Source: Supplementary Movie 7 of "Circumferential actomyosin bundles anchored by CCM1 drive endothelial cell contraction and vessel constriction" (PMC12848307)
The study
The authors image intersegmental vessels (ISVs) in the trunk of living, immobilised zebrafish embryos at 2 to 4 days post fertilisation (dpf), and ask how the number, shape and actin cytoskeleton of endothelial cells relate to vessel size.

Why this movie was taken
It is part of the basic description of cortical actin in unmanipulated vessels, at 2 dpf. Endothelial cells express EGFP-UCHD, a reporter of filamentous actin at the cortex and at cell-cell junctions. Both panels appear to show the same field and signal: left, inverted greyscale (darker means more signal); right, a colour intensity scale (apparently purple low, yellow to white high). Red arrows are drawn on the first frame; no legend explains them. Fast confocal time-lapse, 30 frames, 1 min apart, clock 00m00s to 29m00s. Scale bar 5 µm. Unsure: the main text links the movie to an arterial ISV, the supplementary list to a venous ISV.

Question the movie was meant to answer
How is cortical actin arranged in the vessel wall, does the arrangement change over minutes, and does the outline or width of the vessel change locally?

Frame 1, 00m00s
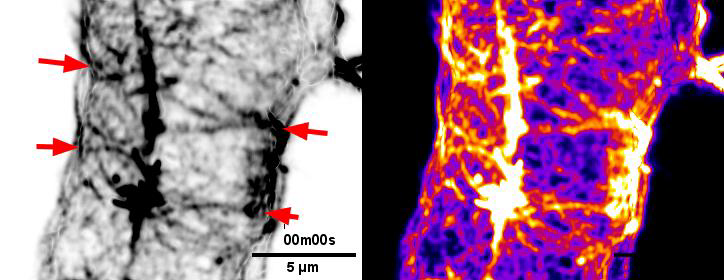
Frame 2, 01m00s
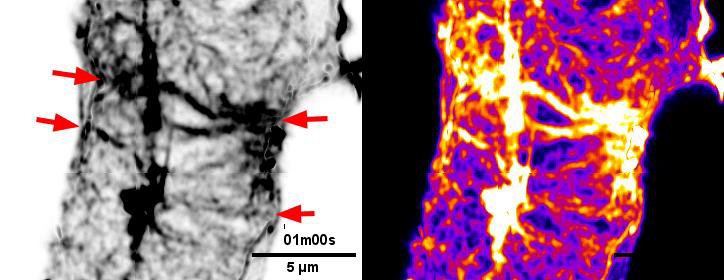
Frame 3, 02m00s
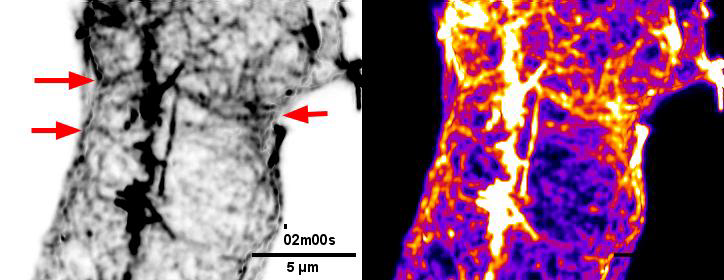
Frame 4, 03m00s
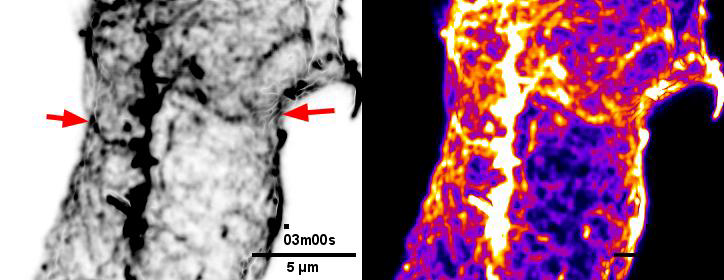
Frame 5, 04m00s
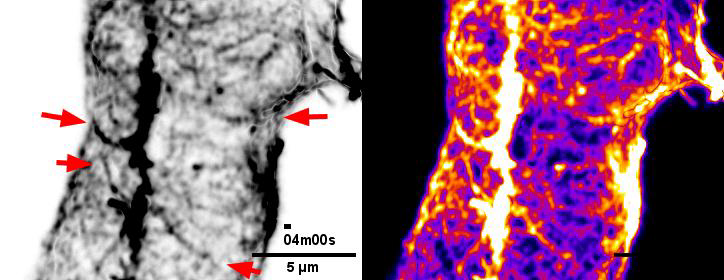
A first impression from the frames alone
Short-lived crosswise bundles keep returning at nearly the same level of the vessel. Seen: individual bundles last one to a few minutes, yet crosswise actin reappears near one level: two strands then dense cables (00m00s-01m00s), a beaded strand (03m00s-04m00s), an inward bar (12m00s-13m00s), the long cable (17m00s-18m00s) and a faint arch (28m00s). The large edge cluster of 21m00s-24m00s also sits there. Inference: the location outlasts its filaments, as if a fixed cue (adhesion, curvature below the process, cell border or matrix) repeatedly nucleates or captures bundles. The notes proposed an anchor at the edge, but not a positional memory across the face. The episodes are separated by several minutes, but too few are seen to claim a period. Other bundles do form elsewhere.

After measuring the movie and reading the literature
Actin bundles favour more than one level
In this one zebrafish vessel, short-lived actin bundles do return just below the side process after gaps of several minutes, but at least one other level is used as strongly, three other movies show no such preference, and what might hold the positions is unknown.

In a small vessel of a 2-day zebrafish, actin bundles cross the broad face of an endothelial cell from a junction to the opposite edge. The first reader noticed that, although single bundles are brief, crosswise actin keeps returning just below the side process, and proposed a fixed cue.

What could not be tested comes first. No marker of adhesion, matrix, nucleus or active RhoA is present, so no cause can be shown. The effect does not repeat: none of three other movies shows clumped bundle levels, and neither of two tested shows recurrence at long delays, though they are shorter or less suited.

The bundles are real. A line detector on the arrow-free panel finds them at the named level in frames 1-4, 13-16, 19-20 and 29. Eleven of 34 episodes lie in this band, against six expected, but the band was chosen after looking. Ridge cover there falls to 0-3% in frames 6-9, returns, falls again in frames 23-27 and returns once more.

Is that more than chance? Axial patterns 12-22 minutes apart match better than block-shifted ones for the face from y 80 downward, in 9 of 9 settings. This counts against my first reading, that no preference existed. Yet the named band alone passes only when the face rims are included (3 of 3, against 0 of 6 trimmed). A scan for clumped episodes mostly fails (p = 0.49; 2 of 16 variants below 0.05), but would miss moderate clumps.

Nor is the level unique. Another, some 4 µm higher near y 50, contributes more to the repeated signal and is the most occupied. For eight minutes the strongest bundle near the right edge in the lower face lies about 2 µm below the named level, with the edge cluster shifted the same way. Edge and bundle changes correlate in this movie (r about 0.35), but not in three others.

The best reading, at about 50%, is that this vessel has several favoured levels at which bundles re-form. A moving edge focus, static texture or chance remain possible.

The authors use this movie to show bundles linking junction and membrane, and their simulation forms bundles repeatedly between anchors set in advance. They do not map bundle positions over time in the figures opened. The nearest other work is periodic cables in fly trachea. What is left as new is recurrence at particular levels in one real vessel, which needs longer movies and an anchor marker.

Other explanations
(1) One fixed cue at this level only, as first proposed, about 10%. For: the named band refills twice; right third at 12-22 min p 0.013-0.023. Against: y 45-55 is at least as strong; lower bundle in frames 5-12.
(2) Bundles follow a moving edge focus, about 20%. For: edge and bundle changes correlate by level, r 0.34-0.37, above all 23 or 25 shifted controls at small offsets. Against: at offsets of 15-20 px ranks fall to 2-3 of 23; within y 80-145 alone ranks are 2 and 6 of 25; absent in 3 of 3 other movies; one switch and one return; edge signal may bleed into the face.
(3) Chance or texture of an uneven cortex, about 20%. For: scan p = 0.49 and 0 of 3 other movies. Against: 9 of 9 settings for y >= 80, though static rim texture could produce this.
(4) Sparse area excluding bundles (nuclear bulge or thin lamella), so its rim looks favoured: not separable from the best reading as its possible cause. Bundles do cross the area at y 165-174 in frames 5-11.
(5) Drift, arrows or display: very unlikely.

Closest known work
Nearest: PMC12848307 (source, opened): same movie; anchorage and alternation of bundles; repeated bundling between set anchors in simulation. Left over: evidence in one real vessel that bundles re-form at particular levels, more than one.
PMC10808230 (passages opened): fly tracheal cables become periodic by fusion of actin nanoclusters. Same geometry; there the array is periodic.
PMC6105311 (passages opened): zebrafish aorta, circumferential actomyosin, oscillating closure of about 40 min. Different process and timescale.
PMC10214536 (passages opened): zebrafish endothelial focal adhesions and cortical F-actin. A possible anchor; no recurrence at one level in the passages read.
PMC6119192 (abstract only): oscillating junctional lamellipodia.
PMC9000090 and PMC5354522 (abstracts only): models and experiments on pulsing RhoA-driven cortex.

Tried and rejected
My first reading, that no level preference was supported, was too strong: the long-lag test went against it. Scan statistic: mostly negative, but power is limited. A single moving edge focus: correlated in the main movie, 0 of 3 elsewhere. Within the upper face alone (y 5-80) the 12-22 min test is not significant in 9 of 9 settings (p 0.087-0.55), and for y 145-235 it is significant in 3 of 9, although y 45-55 contributes most to the full profile. Over the whole length the p values run from 0.003 to 0.07. Limits: Movies 5 and 6 last 20-21 frames, so long lags are few; their face mask is a fixed tilted strip and Movie 6 deforms; Movie 8 is low resolution and was enlarged 2.2 times. No period was tested.

